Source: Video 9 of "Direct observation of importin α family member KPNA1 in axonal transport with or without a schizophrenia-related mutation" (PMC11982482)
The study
The authors culture dorsal root ganglion (DRG) neurons from postnatal mice (C57BL/6J, P2–3), express fluorescently tagged importins, and film them in living, uninjured axons to study their dynamics and the effect of a schizophrenia-related KPNA1 mutation. This movie shows non-mutant KPNA1.

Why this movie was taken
It compares KPNA1 with endosome/lysosome markers by dual-color live confocal imaging (60× objective, 37 °C). Two separate recordings are stacked, each as two grayscale channels of the same axon. Top pair: Venus-KPNA1 above mKO2-Rab7a (late endosome marker). Bottom pair: EGFP-KPNA1 above LysoTracker-Red (dye for acidic organelles such as lysosomes). No drug treatment is stated. Each pair has its own min:sec clock: the top runs 00:00 to 01:48, the bottom 00:00 to 01:33. Scale bars 10 µm, one per pair. The direction of the cell body is not labeled.

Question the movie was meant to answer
How does KPNA1 signal behave over time in the axon, and how does its position and movement compare with that of Rab7a or LysoTracker signal?

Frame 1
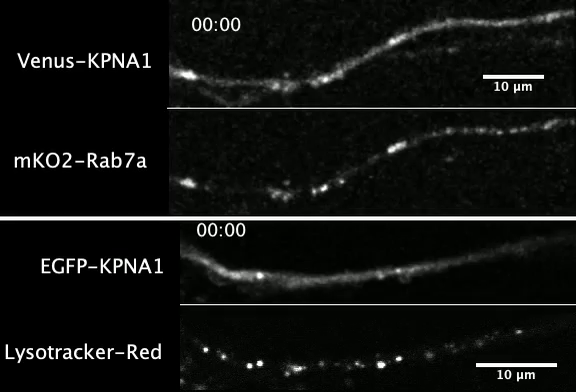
Sensory axons can run far from their nucleus, so a signal generated out in the axon needs carriers to reach it. KPNA1, an importin α, normally recognises nuclear localization signals and, with importin β, takes cargo through nuclear pores; in other work on injured nerve, importins also link axonal cargo to dynein for retrograde transport. Late endosomes, marked by Rab7a, and acidic lysosomes also travel on microtubules through kinesin and dynein, so this experiment asks whether KPNA1 shares their positions and movements in uninjured axons.

At the start, KPNA1 occupies two apparent pools. Much of it fills the axoplasm as a continuous signal, probably soluble or loosely bound protein, while some is concentrated in local patches. In the upper axon, several Venus-KPNA1 patches coincide with Rab7a clusters, which could mean association with late endosomes, although swellings holding more cytoplasm, or spectral bleed-through, could also produce overlap. In the lower axon, EGFP-KPNA1 is smoother, with one sharp punctum matching a LysoTracker-positive organelle and fainter spots near two others. An equally bright acidic neighbour has no distinct KPNA1 spot, so any association is selective. A single frame cannot show transport; travelling together would be stronger evidence of physical association.

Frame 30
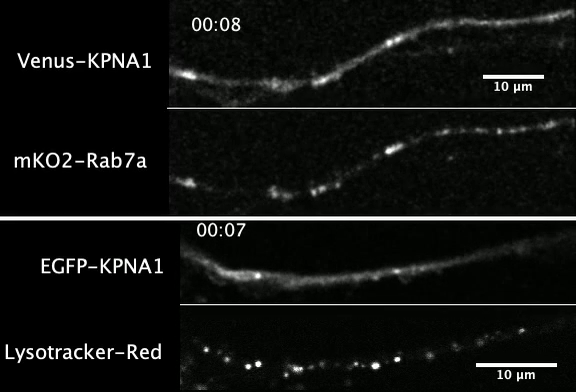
KPNA1 and its organelle partners mostly hold position over these 7–8 seconds. Fast dynein- or kinesin-driven cargo typically moves near a micrometre per second, so a sustained run would have covered several micrometres. Here the main Rab7a clusters and their KPNA1 patches shift by about half a micrometre or less, which could include slight axon flexing. Probably these late endosomes are tethered, paused or crowded together.

In the lower axon, the sharp EGFP-KPNA1 punctum stays on the same acidic organelle throughout, making a chance crossing less likely. Its similarly bright acidic neighbour still lacks a matching spot, which argues against simple LysoTracker bleed-through. Farther along, another bright acidic organelle creeps about half a micrometre toward this pair, and the faint KPNA1 spot on it shifts by the same amount, an early hint of shared movement. The continuous axoplasmic KPNA1 remains, consistent with a large mobile pool, although its exchange cannot be seen here. Stable overlap alone does not show binding.

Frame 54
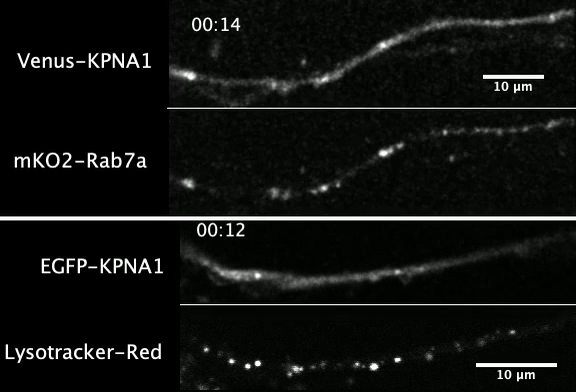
One Rab7a-positive late-endosome cluster now loosens, and KPNA1 moves with its main part. On the rising stretch of the upper axon, the compact cluster separates into a bright body and a trailing bead. The body advances roughly 1 µm toward the lower clusters, and the KPNA1 peak shifts similarly. Because neighbouring clusters barely move, whole-axon drift is unlikely; probably motors are pulling some endosomes out of a crowded group, with KPNA1 on them or in nearby cytoplasm. Bleed-through could still mimic this shared movement.

Beside this axon, a small spot in both channels moves several micrometres away over about four seconds. That is a motor-like speed, but with no clear neurite around it, it could equally be a floating particle.

In the lower axon, one dim acidic organelle runs 4–5 µm outward, away from the sharp-punctum pair, in about five seconds, so fast motors are working here. No KPNA1 spot is seen travelling with it, though a faint one could be missed. The bright distal organelle it passes creeps about a micrometre inward, also without KPNA1, while the sharp punctum stays on its nearly still partner.

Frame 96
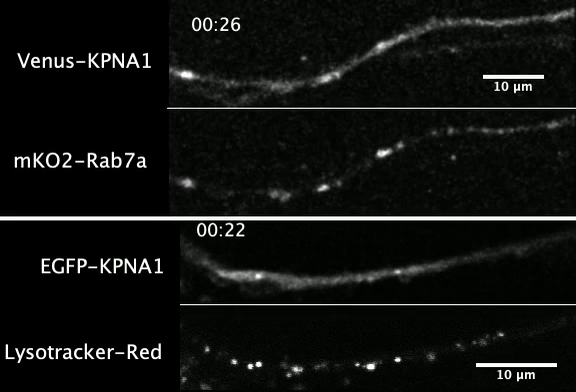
The axon is rearranging its late endosomes locally rather than sending them on long runs. In the upper axon, the cluster at the foot of the rising stretch spreads into several Rab7a-positive beads, then most gather into a compact, elongated body within about ten seconds. Opposing or intermittent motor pulls, or tethering between endosomes, could produce this. KPNA1 peaks beside this body but also forms a broader band reaching up the axon beyond the brightest Rab7a, so bleed-through or endosome binding alone cannot readily explain all of it; local cytoplasmic volume or other structures probably contribute. Higher up, the cluster that advanced earlier stalls after another half micrometre, and its KPNA1 peak stalls with it at undiminished strength.

In the lower axon, the bright distal acidic organelle moves inward 2–3 µm, mostly within six seconds, then stalls. A dimmer one runs about 3 µm outward, so acidic organelles travel both ways here; neither carries a clear KPNA1 spot. The faint KPNA1 spot nearer the sharp-punctum pair creeps another half micrometre with its acidic organelle, while the sharp punctum remains on its stationary partner.

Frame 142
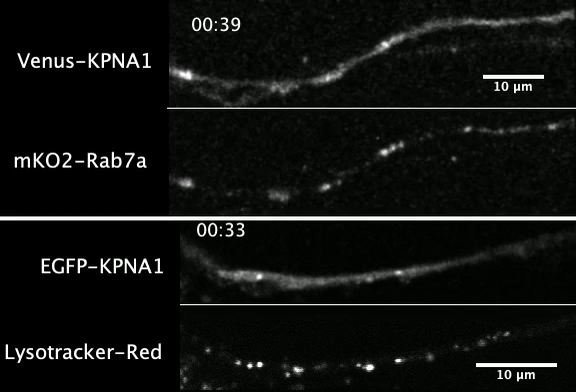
One late endosome now carries KPNA1 along the upper axon. On the flat stretch beyond the rise, a Rab7a bead travels about 3.5 µm away from the rise in eight seconds, nearly 0.5 µm per second, and a weak KPNA1 peak travels with it. Its neighbours do not move this way, so axon sliding cannot explain it; a motor is probably pulling this endosome with KPNA1 on or around it. Bleed-through alone fits poorly, because Rab7a-rich beads elsewhere carry little extra KPNA1. On the rising stretch, for instance, the cluster opens into a chain of three or four beads, yet KPNA1 stays brightest beside the bead facing the foot. At the foot, the Rab7a body and its KPNA1 peak stay within about half a micrometre of each other inside a broader KPNA1 band.

In the lower axon, the bright distal acidic organelle reverses, moving over a micrometre outward before stalling. A dim organelle leaves the one bearing the faint KPNA1 spot and travels outward past the next KPNA1-matched organelle, taking no detectable KPNA1 with it. The sharp KPNA1 punctum and its acidic partner remain together, nearly stationary.

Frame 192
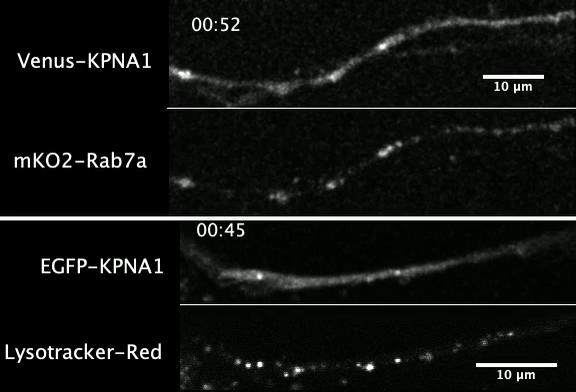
The upper axon's late endosomes shuttle and regroup without leaving, and KPNA1 shuttles with some of them. On the flat stretch, the Rab7a bead that ran outward turns back and covers about 3 µm toward the rise in roughly eight seconds, with a weak KPNA1 peak still on it; such a reversal suggests opposing motors on one endosome. At the foot of the rising stretch, the main Rab7a body creeps nearly 1 µm up the axon over 13 seconds, and the KPNA1 peak beside it moves by the same amount. KPNA1 may ride on these endosomes or share their local cytoplasm. Higher on the rise, beads bunch and spread again, while KPNA1 stays brightest at the foot-facing end.

The off-axon spot, parked in one place for about half a minute, moves back toward the axon. Holding still that long suits a tethered structure better than a floating particle.

In the lower axon, the bright acidic organelles barely move, but a dim one continues outward at about a third of a micrometre per second until it meets another organelle, without visible KPNA1. The sharp KPNA1 punctum keeps its partner, and the faint spot farther along becomes clearer on its own.

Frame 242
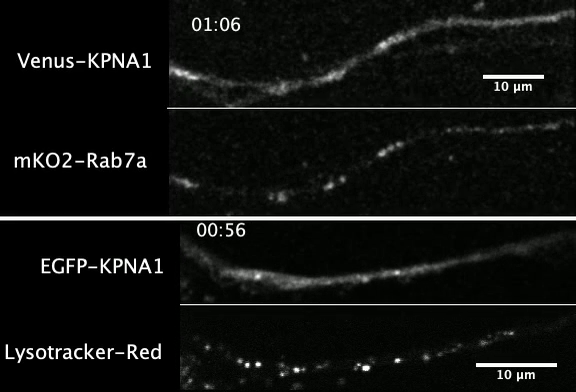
The upper axon's late endosomes are spreading apart again, and KPNA1 spreads with them more clearly than before. The Rab7a cluster at the foot of the rising stretch holds together for about nine seconds, then opens within roughly five into beads a little over 2 µm apart, probably pulled apart by motors or freed from a tether. The KPNA1 peak beside it flattens into a longer band. In the cluster farthest from the rise, KPNA1 also elongates along with Rab7a. The sharp Rab7a beads make defocus an unlikely full explanation. Yet KPNA1 remains smoother than the beads, so much of it may be in the surrounding cytoplasm rather than bound to each endosome.

The off-axon spot reverses again and returns to the place where it had parked before, further favouring a tether.

In the lower axon, the sharp KPNA1 punctum stays with its nearly stationary acidic partner. Farther along, a bright acidic organelle and its KPNA1 spot creep together by about 0.4 µm toward that pair. Dim acidic organelles move faster, one inward by 2–3 µm and another just setting off outward, with no KPNA1 spot seen on either.

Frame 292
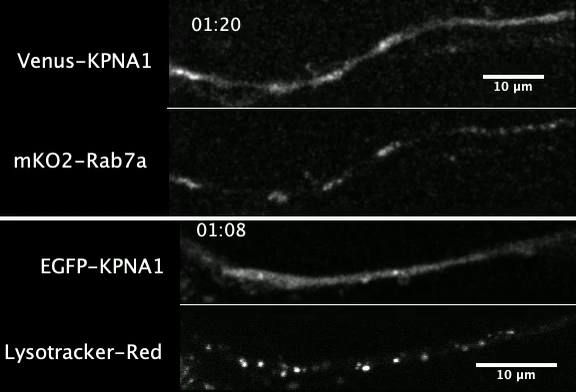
A late endosome again carries KPNA1 along the upper axon's flat stretch. The same Rab7a bead that shuttled earlier moves about 4 µm away from the rise in eight seconds, near 0.5 µm per second, and a KPNA1 peak keeps pace, so the association survives repeated reversals. At the foot of the rise, Rab7a beads draw together, then spread into a chain, and KPNA1 condenses and lengthens more smoothly. Higher up, KPNA1 remains brightest at the foot-facing end of the cluster.

The axon probably bears a thin, motile side process, with the off-axon spot as its tip. The spot holds still for about nine seconds, then moves 1.5–2 µm toward the axon while a fine strand, visible in both channels, links it to the foot cluster. A filopodium-like protrusion could carry cytoplasmic KPNA1 and Rab7a.

In the lower axon, the sharp KPNA1 punctum and its partner shift together by only about 0.3 µm. The punctum fades somewhat; its partner is too bright on this display to show whether it fades equally. A dim acidic organelle continues outward about 3 µm without visible KPNA1.

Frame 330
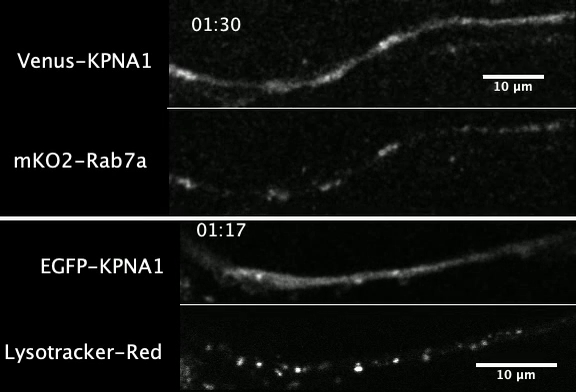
An acidic organelle in the lower axon carries KPNA1 in a distinct step. The bright organelle beyond the sharp-punctum pair moves about 1 µm toward that pair, mostly within four seconds, and its KPNA1 spot follows at the same pace, extending their earlier shared creep. A distal acidic organelle moves outward while others hold still, so axon drift cannot explain it. Other bright organelles without matching KPNA1 spots argue against bleed-through. Probably KPNA1 is on or tethered to this organelle, drawn by intermittent motor activity. As it moves, a dimmer organelle separates and heads the other way without visible KPNA1. The sharp punctum keeps its partner but does not regain its earlier brightness.

In the upper axon, the late-endosome clusters loosen and tighten within a micrometre or so, with broader KPNA1 patches beside them. On the flat stretch, the shuttling bead turns back by about a micrometre and KPNA1 turns with it. The off-axon spot retreats about 1 µm to near its usual place as its strand fades, consistent with a side process. Another KPNA1 spot drifts nearby without matching Rab7a, so the two channels do not simply copy each other.

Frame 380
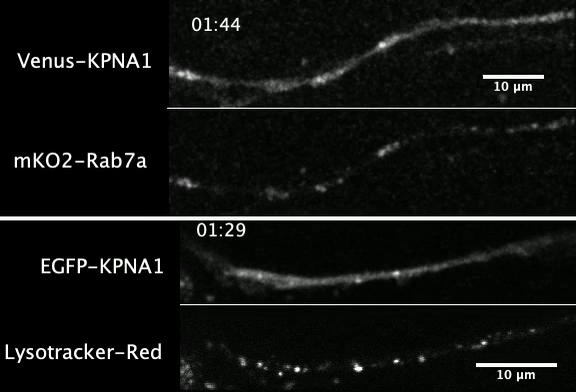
KPNA1 moves with one of two separating late-endosome groups in the upper axon. At the foot of the rising stretch, the Rab7a body opens into two beads that end about 4 µm apart. The lower bead travels roughly 1 µm away from the rise while the upper one shifts only a fraction of a micrometre the other way, and the KPNA1 peak goes with the lower, moving bead. Bleed-through should have marked both beads more evenly, so KPNA1 probably associates unequally with endosomes. Higher on the rise, KPNA1 still favours the foot-facing end of an elongated Rab7a cluster, which holds still.

In the lower axon, the two KPNA1-matched organelles beyond the sharp-punctum pair hold still, so the earlier step was brief. Around them, dimmer acidic organelles keep moving: one runs about 4 µm outward in under five seconds, near motor speed, and others travel both ways. None carries a visible KPNA1 spot, so the fastest acidic traffic here appears poor in KPNA1, though faint spots could be missed. The distal bright organelle moves about 1.5 µm outward. The sharp punctum and its acidic partner dim together, consistent with a focus change or bleaching rather than KPNA1 release alone.

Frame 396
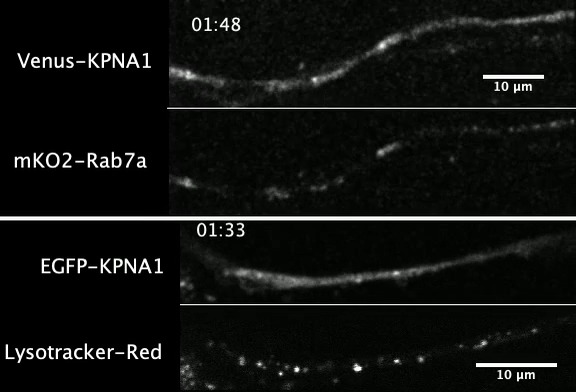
KPNA1 at the foot of the upper axon's rising stretch spreads and regathers within seconds while still moving with its late endosome. Its peak flattens into a band, then sharpens as the movie ends, about half a micrometre farther from the rise, just where the lower Rab7a bead has also crept. The bead dims as KPNA1 brightens, so brightness does not rise and fall together even though position does; that argues against simple bleed-through and suggests KPNA1 accumulates on or beside this endosome, although focus could contribute. Higher up, KPNA1 still favours the foot-facing end of the elongated Rab7a cluster.

In the lower axon, most bright acidic organelles hold still. The sharp KPNA1 punctum stays dim on a partner that has also dimmed, while the other two KPNA1 spots keep their strength and position on their acidic organelles.

Across the recordings, KPNA1 mostly fills the axoplasm, with patches partly and selectively matching late endosomes and acidic organelles. KPNA1 moved with one shuttling Rab7a bead over about 5 µm and with one acidic organelle over about 3 µm in slow steps. The fastest acidic organelles showed no KPNA1, and direct binding remains unproven.

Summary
KPNA1 can bind nuclear-import cargo, while late endosomes and lysosomes ride microtubule motors. In both uninjured axons, KPNA1 fills the axoplasm continuously and concentrates in a few patches.

In the upper axon, Rab7a-positive late endosomes mostly regroup locally, and the KPNA1 peaks move with them. The rising-stretch cluster advances nearly 2 µm by 00:17 and then stays, opening and closing. The foot cluster creeps up the axon by 00:52, then back down and apart by 01:48, with its KPNA1 peak following throughout. On the flat stretch beyond the rise, one Rab7a bead shuttles over about 5 µm at up to 0.5 µm per second, outward at 00:26–00:34 and 01:04–01:14 with a return between, and KPNA1 travels with it.

In the lower axon, one KPNA1 punctum stays with an almost stationary acidic organelle, both fading by 01:33. A second matched pair holds position. A third organelle and its KPNA1 spot creep together by nearly 3 µm, with a step near 01:10–01:15. Dimmer acidic organelles meanwhile run 3–8 µm, some near 1 µm per second (00:06–00:14, 01:20–01:25), mostly outward, without visible KPNA1.

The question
The movie answers partly. KPNA1 is mostly diffuse, with patches that persist, spread and sharpen over seconds. The patches coincide with the larger Rab7a clusters and a few acidic organelles; many Rab7a beads have only weak KPNA1 and many LysoTracker spots none. KPNA1 does move with some partners: bidirectionally with a late endosome over several micrometres, and slowly with an acidic organelle. It was not seen on the fastest acidic organelles, though these are dim and weak signal could be missed. Simple bleed-through is unlikely, because the ratio of KPNA1 to Rab7a differs between beads and changes with time; in the study's mutant-KPNA1 recording, a bright running Rab7a bead leaves no trace in the KPNA1 channel, although its settings may differ. Position matching therefore supports association, but not direct binding, and direction relative to the cell body is unknown. The two markers come from separate axons, one each, so they cannot be compared quantitatively.

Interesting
First, KPNA1 is unevenly shared among endosomes. It stays brightest at the foot-facing end of the rising-stretch cluster, and at the foot it goes with the bead that moves away (01:30–01:48). Confidence is high for the pattern, low for the cause: some endosomes may bear more KPNA1, or sit in thicker cytoplasm. Photobleach one bead and measure KPNA1 recovery, with a volume marker.

Second, the acidic organelles with clear KPNA1 are bright and slow, whereas the fast ones are dim and show none. KPNA1 could mark a less mobile, perhaps larger subset, but the sample is tiny and faint organelles may hide KPNA1; confidence is low. Track many organelles in kymographs, with and without KPNA1 knockdown.

Third, late-endosome groups open and close without leaving, and one bead reverses repeatedly. Opposing motors or membrane contacts could explain this; confidence is high for the behaviour, low for mechanism. Inhibit dynein or disrupt tethers, and image faster at super-resolution.

